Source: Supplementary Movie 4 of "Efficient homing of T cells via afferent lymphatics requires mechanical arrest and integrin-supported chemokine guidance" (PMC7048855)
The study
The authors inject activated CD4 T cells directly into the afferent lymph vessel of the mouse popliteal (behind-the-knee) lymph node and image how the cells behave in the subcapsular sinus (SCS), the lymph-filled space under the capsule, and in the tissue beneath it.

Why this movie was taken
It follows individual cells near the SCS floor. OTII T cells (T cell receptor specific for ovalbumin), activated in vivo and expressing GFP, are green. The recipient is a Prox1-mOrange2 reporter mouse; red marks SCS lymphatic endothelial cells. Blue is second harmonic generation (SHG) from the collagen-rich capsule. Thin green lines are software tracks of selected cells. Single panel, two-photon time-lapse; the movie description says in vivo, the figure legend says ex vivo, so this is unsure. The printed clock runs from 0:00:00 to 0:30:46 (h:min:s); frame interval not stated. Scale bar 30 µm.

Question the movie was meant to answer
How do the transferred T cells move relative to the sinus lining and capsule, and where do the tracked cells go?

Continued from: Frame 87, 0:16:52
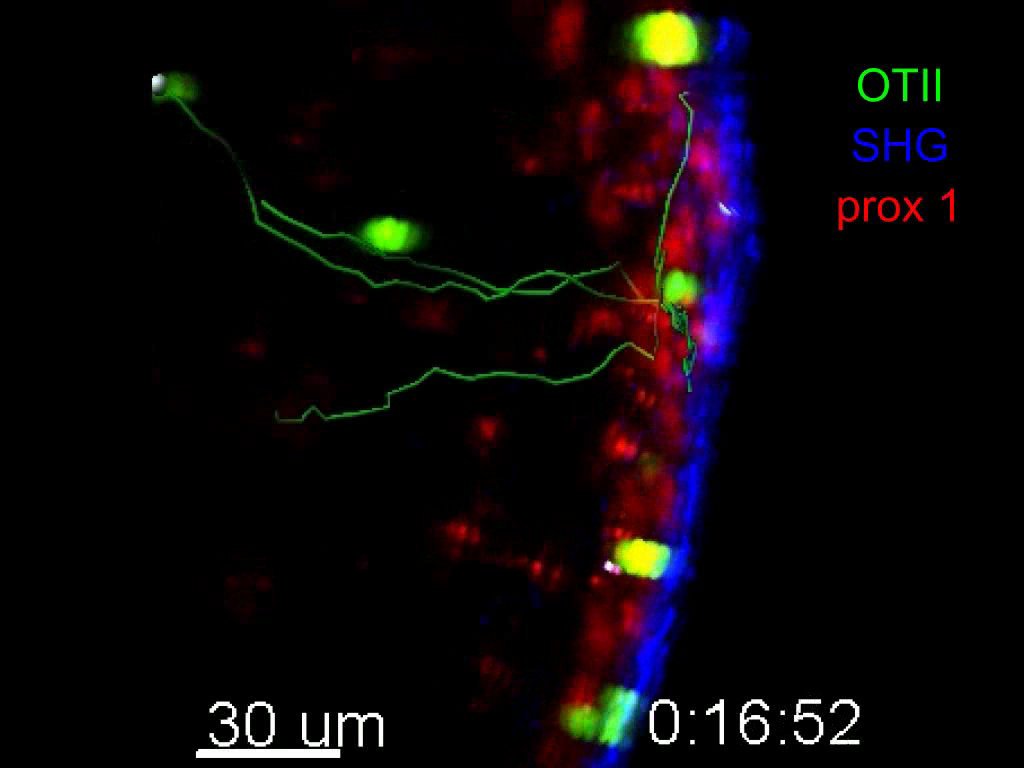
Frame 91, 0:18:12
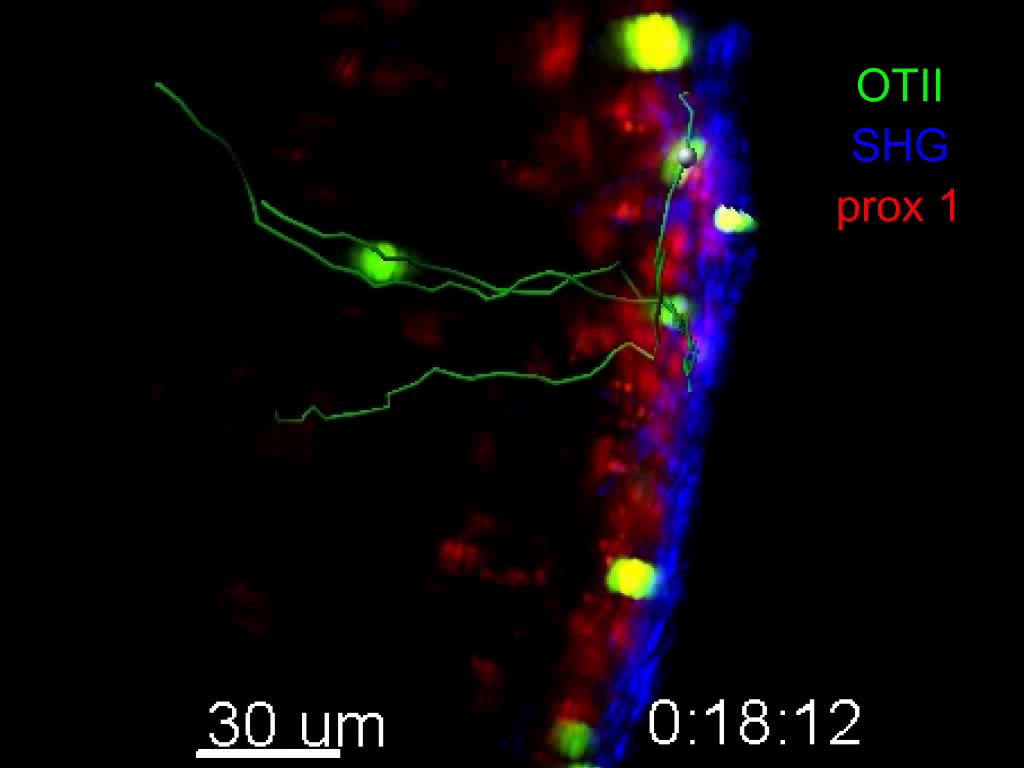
A newly marked T cell begins crawling along the sinus, following the lining instead of crossing it. It appears between capsule and Prox1-positive floor by 0:17:12, just below the large stationary cell. A bright cell against the capsule comes into view over the same frames without travelling, so tissue movement may have carried both into the imaged depth. The marked cell first makes little headway and stretches along the sinus by 0:17:52, then covers nearly 10 µm in 20 s. That burst, almost 30 µm/min, exceeds the crawling speeds seen so far; elongation beforehand favours active propulsion, perhaps with help from lymph flow. Its track points toward the exit used by the first two cells, but entry is not yet shown.

The second tracked cell leaves the field at the deep edge, so its later fate is unknown.

The exit-side, mid-sinus and stalled parenchymal cells all shift about 4–6 µm along the node edge, in the same direction as Prox1-positive landmarks, which move about 3.5 µm. This is mostly tissue drift and not crawling. They remain parked, and the exit-side cell only dims and looks smaller, perhaps through a change in shape or depth.

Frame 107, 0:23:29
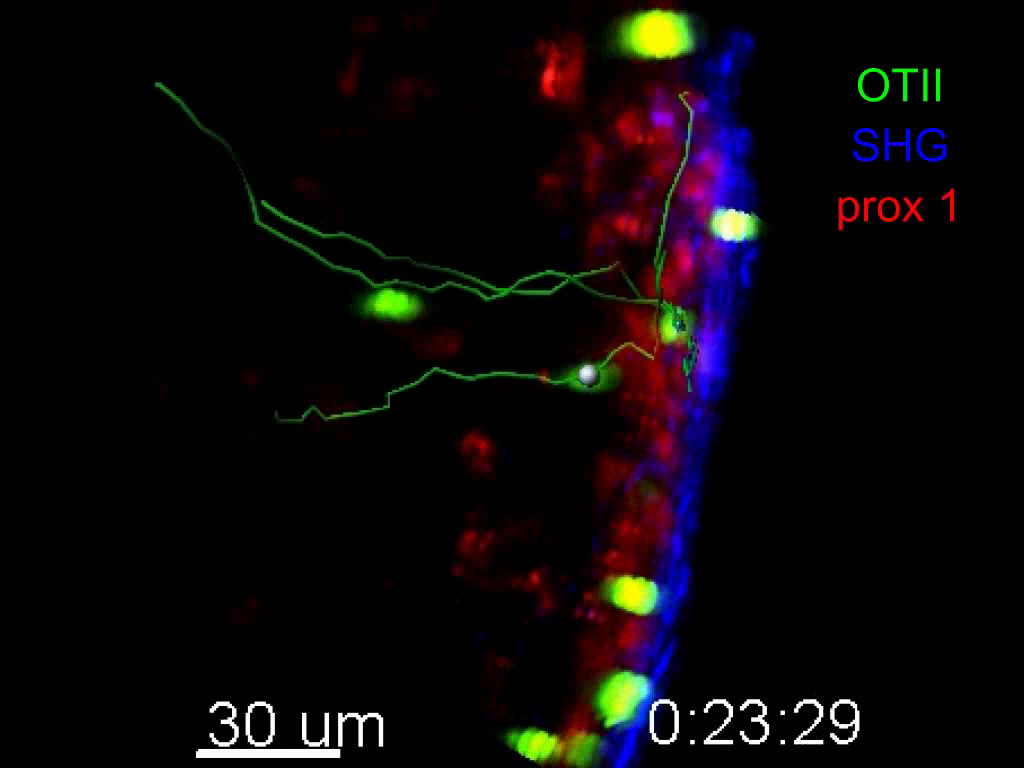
The third tracked T cell crosses the sinus floor and enters the parenchyma after searching along the lining. It first crawls about 23 µm along the Prox1-positive layer in 59 s, nearly stalls until 0:20:51, then slides about 13 µm past the parked exit-side cell. By 0:22:30 its front is on the parenchymal side while its stretched rear still touches the sinus beside that neighbour, as expected for a cell squeezing through a narrow gap. By 0:23:29 it is free and advancing at about 11 µm/min.

Its drawn track leaves the sinus about 12 µm beyond the earlier exits, but the Prox1-positive lining has drifted about 10 µm the same way since the second cell crossed. Measured against the tissue, all three exits fall within about 3 µm, less than one T cell across. A shared or immediately adjacent opening is therefore likely, though no gap is resolved. In other work, dendritic cells leave the sinus through preformed pores in its floor (PMC8231499).

Bright T cells enter view at the lower sinus. One advances along the lining and another appears toward the parenchyma, but its crossing is unresolved. The mid-sinus cell stays parked.

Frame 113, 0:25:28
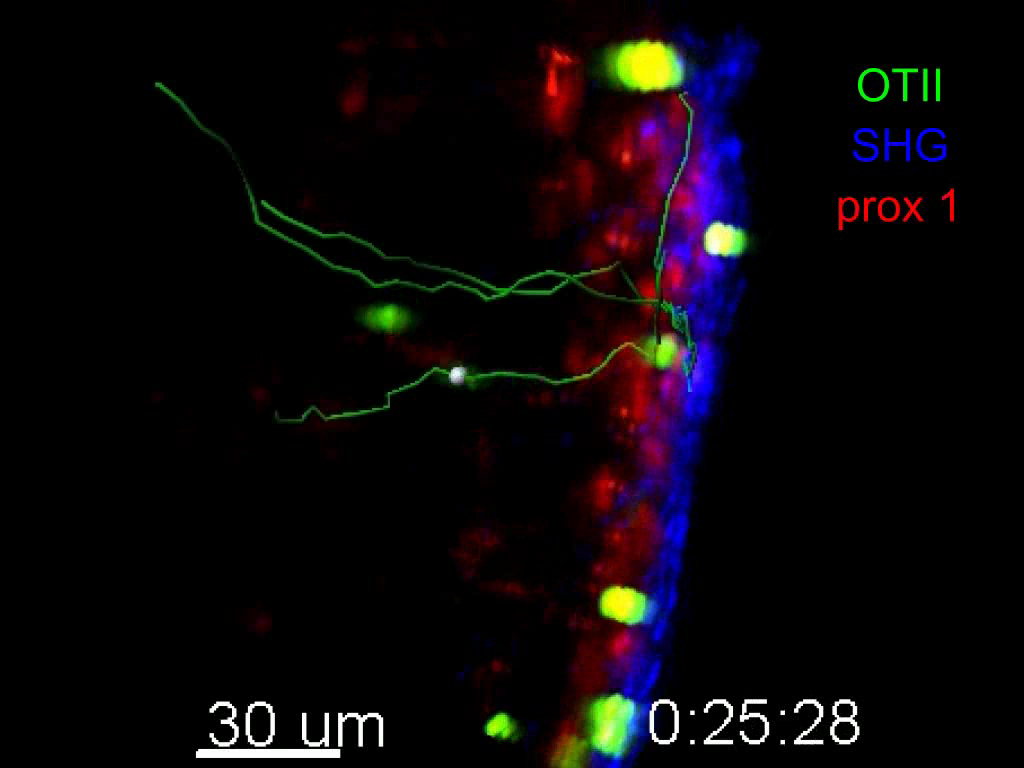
The third tracked T cell has resumed free migration in the parenchyma, confirming its exit. It covers about 27 µm inward in 119 s. It moves at nearly 19 µm/min in the first minute and about 9 µm/min in the second, the same run-and-slow pattern as the second cell. Its drawn path lies about 17 µm from the earlier corridor, but tissue drift accounts for roughly half of that. It therefore runs nearly parallel and perhaps 6–10 µm away, close enough for neighbouring branches of one stromal scaffold to guide all three, though none is labelled. Its GFP fades while its marker continues, probably as it moves out of the imaged depth.

Near the lower sinus, an unmarked cell moves about 8 µm inward, elongates, then shortens and shrinks. It now lies clear of the Prox1-positive layer, although its crossing was not seen.

The capsule-side, mid-sinus and stalled parenchymal cells shift about 3–4 µm with the tissue and remain parked. The exit-side cell shifts about 6 µm, up to 3 µm more than the lining beside it, but stays on the sinus side. A nearby exit is still not enough to draw it through.

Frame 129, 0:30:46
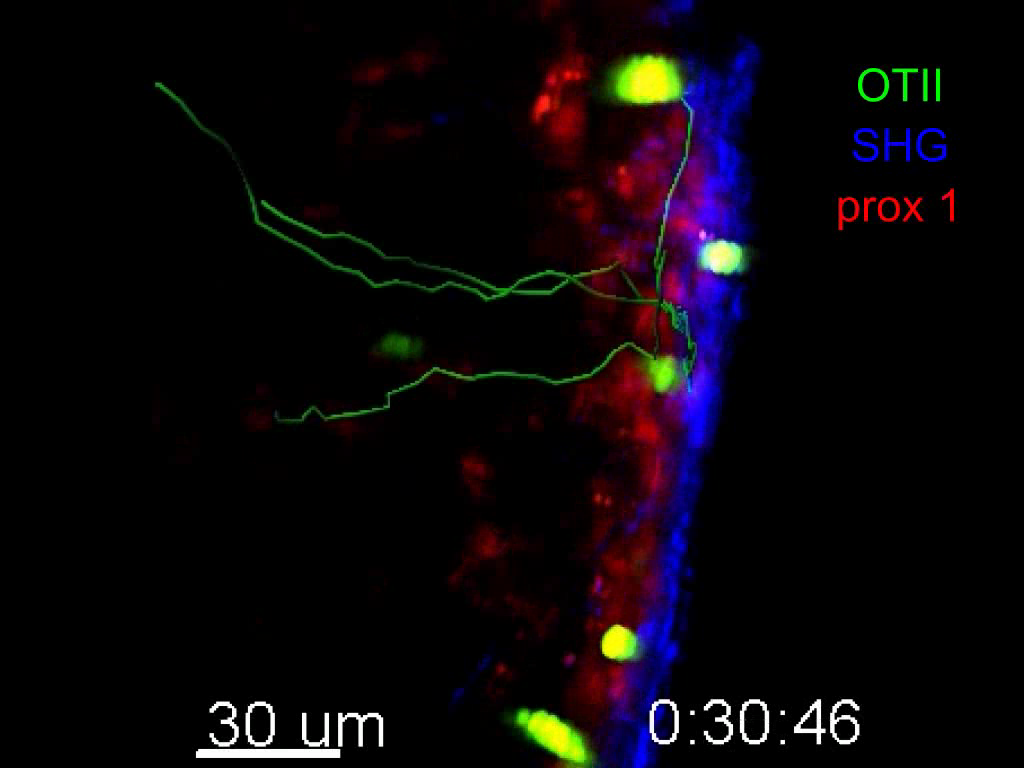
The third tracked T cell completes its path into the parenchyma, so all three tracked cells crossed the sinus floor and moved deeper. It covers about 39 µm by 0:29:07, slowing from about 15 to 8 µm/min, and ends roughly 70 µm from the floor. Its GFP stays faint before the marker disappears, so it probably left the imaged depth.

Near the lower sinus, a bright unmarked T cell appears to be crossing. After shifting back and forth along the lining, it lengthens to about 19 µm by 0:30:46, its front on the parenchymal side and its rear over the Prox1-positive layer. A dimmer neighbour overlaps it beforehand, so which cell stretched is unsure.

The exit-side and capsule-side cells only drift with the tissue. The mid-sinus cell shifts about 8 µm, slightly more than drift, but stays in the sinus. Crossing thus appears to depend on each cell's state and local access; because the tracked cells were selected, they do not give the fraction that enters.

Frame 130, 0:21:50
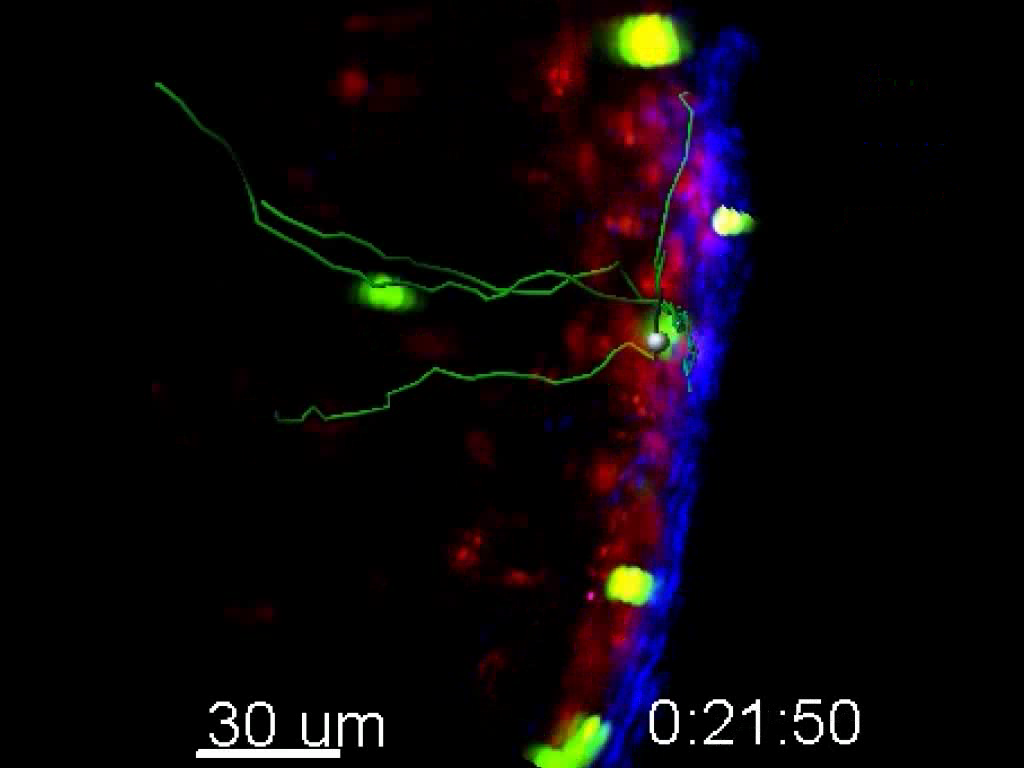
The printed clock has jumped back from 0:30:46 to 0:21:50, so this is a replay and not T cells returning to the sinus. The third tracked T cell is again at the sinus floor, about 40 s before its front was seen in the parenchyma. Its marker lies against the parked exit-side cell, and their GFP signals merge, which fits close contact or overlap in depth. It is probably probing the lining here before squeezing through.

Comparing the two times in clock order, the parked sinus cells and the stalled parenchymal cell all shift about 7–12 µm the same way along the node edge, roughly 1 µm/min, and the Prox1-positive lining itself moves about 8 µm. The exit-side cell's net movement is thus no more than tissue drift, whereas the mid-sinus cell goes about 4 µm farther than the lining. The same exit-side cell flanked the second and third crossings, which fits the shared or adjacent opening that drift-corrected positions suggest, though no gap is resolved.

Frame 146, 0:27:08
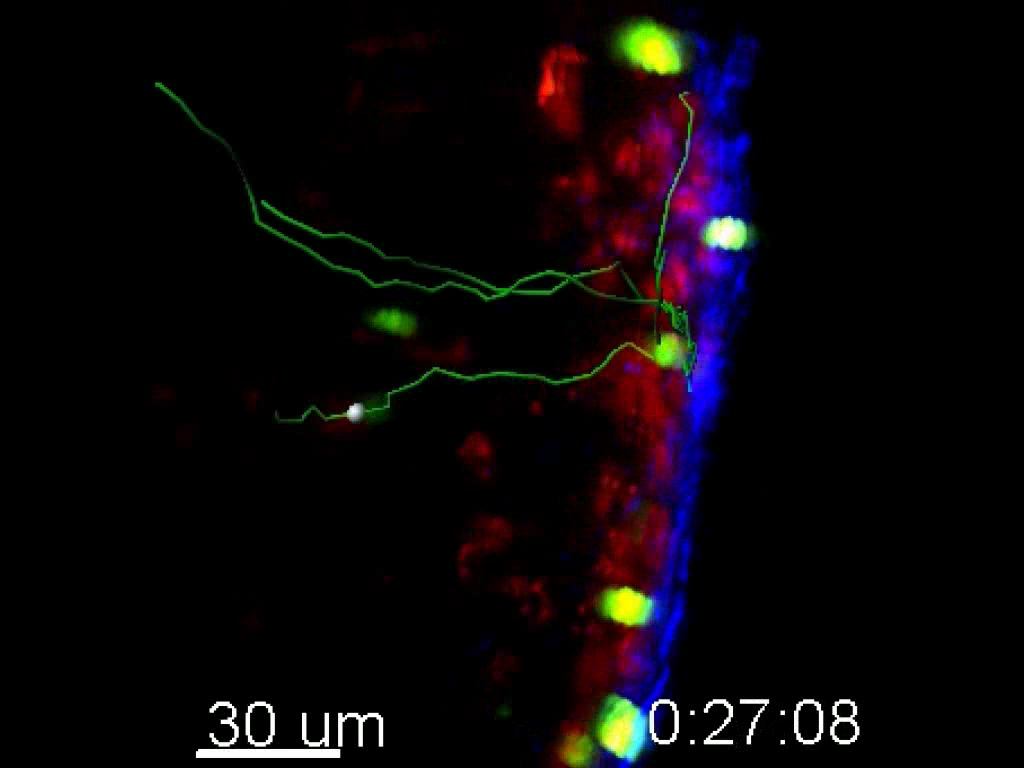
In this replayed stretch, the third tracked T cell goes from contact with the sinus floor to free migration, ending about 65 µm from its start after 318 s (net about 12 µm/min). It covers only about 10 µm in the first minute while squeezing through, peaks near 19 µm/min once free, slows to about 9, then recovers to about 14. The slowest minute of its crawl thus falls inside the tissue, where it probably pauses to repolarise. Faint GFP still trails its marker, so it has not fully left the imaged depth.

Once it leaves, a single compact exit-side cell remains, so the merged GFP was two cells. That cell shifts about 4 µm over the whole stretch, the same as the lining beside it and within the uneven 2–6 µm drift of other parked cells, so it gains no net ground toward the parenchyma.

Near the lower sinus, an elongated parenchymal cell shrinks and nearly vanishes, probably into another depth, while a bright neighbour stays in the sinus.

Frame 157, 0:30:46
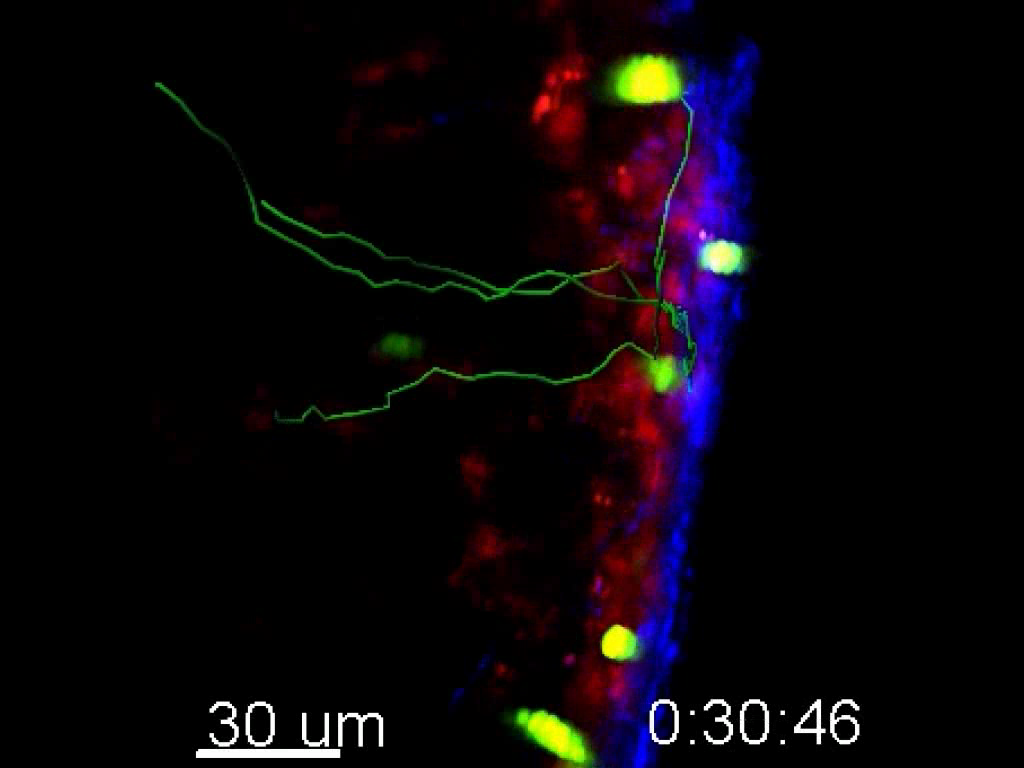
In this replayed ending, the third tracked T cell slows as it goes deeper, while a bright unmarked T cell probably crosses the floor at a second site. The tracked cell covers only about 17 µm in 139 s (about 7 µm/min) on a slightly zigzag path, and its faint GFP is lost by 0:29:27. It may be pausing to turn, or heading out of the imaged depth, which would shorten its apparent path.

The lower bright cell creeps about 7 µm one way along the lining, reverses by 0:28:47, then moves about 9 µm inward after 0:30:06 as it elongates. No comparable cell remains at its sinus position, so it, not the dim neighbour it overlaps, is probably the crossing cell. It lies about 75 µm from the tracked cells' exit once tissue drift is allowed for, which suggests that entry is not confined to one opening.

The mid-sinus cell rounds up and steps about 3 µm between 0:28:27 and 0:28:47 without the other parked cells, so drift alone does not explain its movement.

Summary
Activated CD4 T cells delivered in lymph search the subcapsular sinus individually, and some cross its Prox1-positive floor and crawl deeper. At 0:00:00 most line the sinus in near single file, though a few already lie inside. Stalls, reversals and opposing paths favour active crawling over simple carriage by lymph. An upper unmarked cell stretches over the floor, draws in its rear and is free by 0:03:58. The first tracked cell is inside by 0:05:37. The second starts crossing near 0:07:37, detaches from its sinus neighbour by about 0:08:36 and reaches roughly 100 µm deep by 0:16:52. The third crawls along the lining from 0:17:12, crosses around 0:22:30 and is free by 0:23:29. Allowing for tissue drift, all three leave the sinus at nearly the same spot. Inside, the tracked cells mostly move at 8–19 µm/min, with slowing and turns, until they leave the field or fade, probably by changing depth. Several rounded cells stay parked in the sinus, moving mainly with tissue drift. Another cell is probably crossing at a separate site at 0:30:46.

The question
The movie answers clearly for the selected cells, but only partly for the population. T cells move along the lining, between capsule and floor, and all three tracked cells then cross inward at about one site and migrate away from the capsule. The best evidence is 0:04:38–0:05:37 for the first, 0:07:37–0:09:56 for the second and 0:22:30–0:25:28 for the third; the frame at 0:11:35 shows the second well inside. No complete return to the sinus was seen. Selected tracks cannot give the fraction that enters. Endothelial gaps, molecular cues and final destinations are unresolved, and frames after the clock resets are replay, not independent evidence.

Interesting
Three cells use one exit. The third track leaves the sinus about 12 µm from the others as drawn, but the lining drifts about 10 µm in between, so in the tissue's own frame all three exits fall within about 3 µm, beside the same parked cell. This points to a preformed portal, an opening kept by the first cell, or a local cue. Confidence is high for clustering and moderate for one opening, since no gap is resolved. Map many drift-corrected crossings against labelled endothelial junctions.

Some cells stay parked while others cross beside them. The round exit-side cell remains on the sinus side from the start to 0:30:46, so access alone may not suffice; activation state, chemokine response or viability could differ. In the study's companion movies, cells treated with pertussis toxin, which blocks chemokine-receptor signalling, crawl in the sinus but rarely enter, and cells lacking four integrin chains still walk there, so a weak chemokine response is a fair first guess. Confidence is high for retention and low for cause. Combine viability and calcium reporters with CCR7 levels on parked and crossing cells.

Crossing looks like long searching, then brief passage: the first cell searches for over four minutes, then emerges within about a minute. Finding a permissive site may therefore be limiting. Confidence is moderate, as depth changes could mimic sudden emergence. Use faster volumetric imaging with membrane and actin reporters, and test ROCK or myosin II inhibition.

